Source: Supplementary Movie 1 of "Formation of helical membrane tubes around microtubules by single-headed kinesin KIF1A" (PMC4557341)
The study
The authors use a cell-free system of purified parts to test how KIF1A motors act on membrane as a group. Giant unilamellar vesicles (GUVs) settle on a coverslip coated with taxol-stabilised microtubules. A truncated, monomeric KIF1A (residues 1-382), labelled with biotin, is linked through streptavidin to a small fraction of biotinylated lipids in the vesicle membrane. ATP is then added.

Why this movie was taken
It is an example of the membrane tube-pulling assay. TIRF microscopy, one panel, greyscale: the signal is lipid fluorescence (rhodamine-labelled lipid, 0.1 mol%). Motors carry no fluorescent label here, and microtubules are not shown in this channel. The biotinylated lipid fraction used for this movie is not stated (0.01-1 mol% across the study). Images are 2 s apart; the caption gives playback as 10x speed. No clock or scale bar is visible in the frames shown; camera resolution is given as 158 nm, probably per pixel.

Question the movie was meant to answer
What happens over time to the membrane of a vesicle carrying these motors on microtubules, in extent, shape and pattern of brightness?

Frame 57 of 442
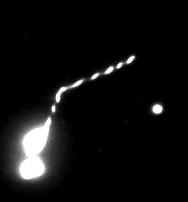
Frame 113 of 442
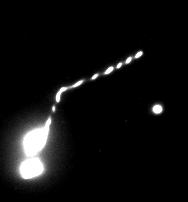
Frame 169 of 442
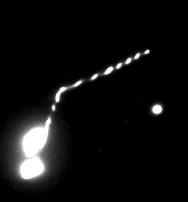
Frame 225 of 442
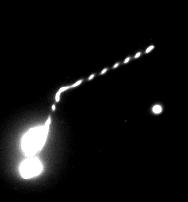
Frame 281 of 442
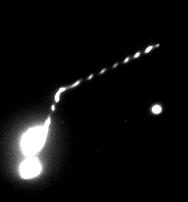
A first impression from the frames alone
Sudden slip evens out the swelling spacing without changing their number, as if trapped turns were redistributed. Seen: before the slip the swellings beyond the bend are crowded toward the tip and spread out near the bend. Within one 2 s step the inner ones jump toward the vesicle, the displacement fading toward the tip and toward the bend, and spacing becomes nearly regular. Seven swellings are present before and after, the tip does not retract, and the lean survives. Inference: a local pin let go between two held ends. A coil with fixed ends must keep its number of turns but can share out its pitch, which predicts this outcome. A pearling pattern responding to a tension jump could instead merge, lose or change the size of pearls. The fast return to even spacing implies an elastic interaction between turns.

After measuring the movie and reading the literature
Sudden slip evens out a membrane coil
In one movie, a membrane tube coiled around a microtubule abruptly evened out the spacing of its turns without gaining or losing any; the source paper already shows and explains this single event, though the movie also shows the coil jumping sideways and starting to flicker at that moment.

A membrane tube pulled by single-headed KIF1A shows a row of oblique swellings, which the source authors interpret as turns of a helix around a microtubule. The first reader noticed that their spacing suddenly evens out.

Limits first. This is one event in one movie. Neither microtubule nor motors are visible, so the cause of the slip cannot be tested here.

The event is real. It falls between frames 175 and 176, the largest change in the tube region, with no duplicated frames. Beforehand, gaps near the bend are 16-18 px and those nearer the tip about 10.5 px. In one step swellings 2, 3 and 4 move towards the vesicle by 1.9, 4.4 and 1.5 px, the outer ones 0.6 px or less. Seven swellings are counted in 70 of 70 frames around it. Gap variation falls from 0.26 to 0.16 at once and to 0.07 later. The tip keeps advancing, the bead below the bend stays put and the lean survives. About a quarter of the shift takes several further frames, and some gradient remains.

The source paper already has it. Fig. 1f is a kymograph of this tube, and its legend calls the step a rapid relaxation of the pitch. The text says winding number is conserved and energy minimisation leaves a uniform pitch. That is the reader's inference, in print. Fig. 1f implies 1 s per frame and the caption 2 s, so absolute speed is uncertain.

The paper attributes uneven pitch to motor activity and does not discuss a pin. In the pixels, swelling 3 is the steadiest sideways of the first six before the slip. In the slip step swellings 2-6 jump sideways by 1.3-1.9 px, measured at their own positions, and a brightness flicker begins that neighbours share and that fades towards the tip. I infer that something stuck to the glass came loose, at about 60%. Against this, jump and flicker peak at swelling 4 and are broad, saturation muted swelling 3's earlier brightness, the order of slip and jump is unresolved, and a later sideways shift at frame 325 brought no clear pitch change, although pitch was already nearly even. Release of a motor cluster alone remains possible.

Pearling is unlikely: nothing merged or vanished and the swellings stay oblique, although swelling 3 did shrink.

Verdict: a true observation, already reported with the same explanation. What is left is a suggestion about the trigger in one event.

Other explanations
1. A motor cluster holding the tube on the microtubule lets go while the microtubule stays put, closest to the paper's view that uneven pitch comes from motor activity. For: motors are thought to sit all along the tube. Against: a shared sideways jump of swellings 2-6 and lasting correlated flicker are not obvious consequences. Motors unlabelled, so untested. About 30%; the two may coincide.

2. Pearling of an uncoiled tube after a tension change. For: swelling 3 does shrink. Against: consistent lean, no merging or loss in 70 frames, shift peaked locally. About 5%.

3. Tilt or focus change altering only appearance. For: brightness falls about a fifth to a quarter and flickers. Against: shifts up to 6 px along the axis persist while the tip, the bead below the bend and the reference vesicle stay. Below 3% for the pitch change; probably part of the brightness change.

4. Stage jump or splice: bead below the bend within 0.1 px, tip continuous, no duplicates. Below 2%. A dropped interval cannot be excluded and would change only the speed.

5. Sideways jump an artefact of turns sliding through fixed windows: tested by measuring at each swelling's own position; the jump remains 1.3-1.9 px. Rejected.

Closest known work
PMC4557341 (source; opened) is the nearest: same tube, same event, same explanation by conserved winding number and relaxation to uniform pitch. Left as new: only the per-turn displacements and the coincident sideways jump and flicker, which point to a surface release where the paper names motor activity.
PMC9767927 (passages opened): single-headed KIF1A drives nanorods in left-handed helical orbits; supports winding, but no membrane coil or slip.
PMC7244531 (opening of abstract only): kinesin-14 twists and coils microtubules; no membrane tube.
PMC8832490 (opening of abstract only): actomyosin-pulled nanotubes; no helix in the opening seen.
Searches on pitch relaxation or slip of coiled membrane tubes returned no other case.

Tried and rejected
Duplicate or spliced frames: none. Stage drift: first box for the lone vesicle missed it (NaN); the second caught only its edge, but it and the bead below the bend are steady. Swelling appearing or vanishing in the slip: none in 70 frames. Bend position: its centroid wanders by about 1 px and moves at the slip too, so a strictly fixed bend is not shown; the bead below it is fixed. Sideways jump as a window artefact: rejected. Illumination flicker: rejected, since the tip, GUV and below-bend segments do not share the change. Lipid conservation: not testable (saturation, evanescent flicker). A second release to test the trigger: the later sideways shifts (frames 325, 384) come with near-uniform pitch, so uninformative. Tip speed falls from 0.20 to 0.11 px/frame after the slip, but the tip slows throughout, so no link is claimed.

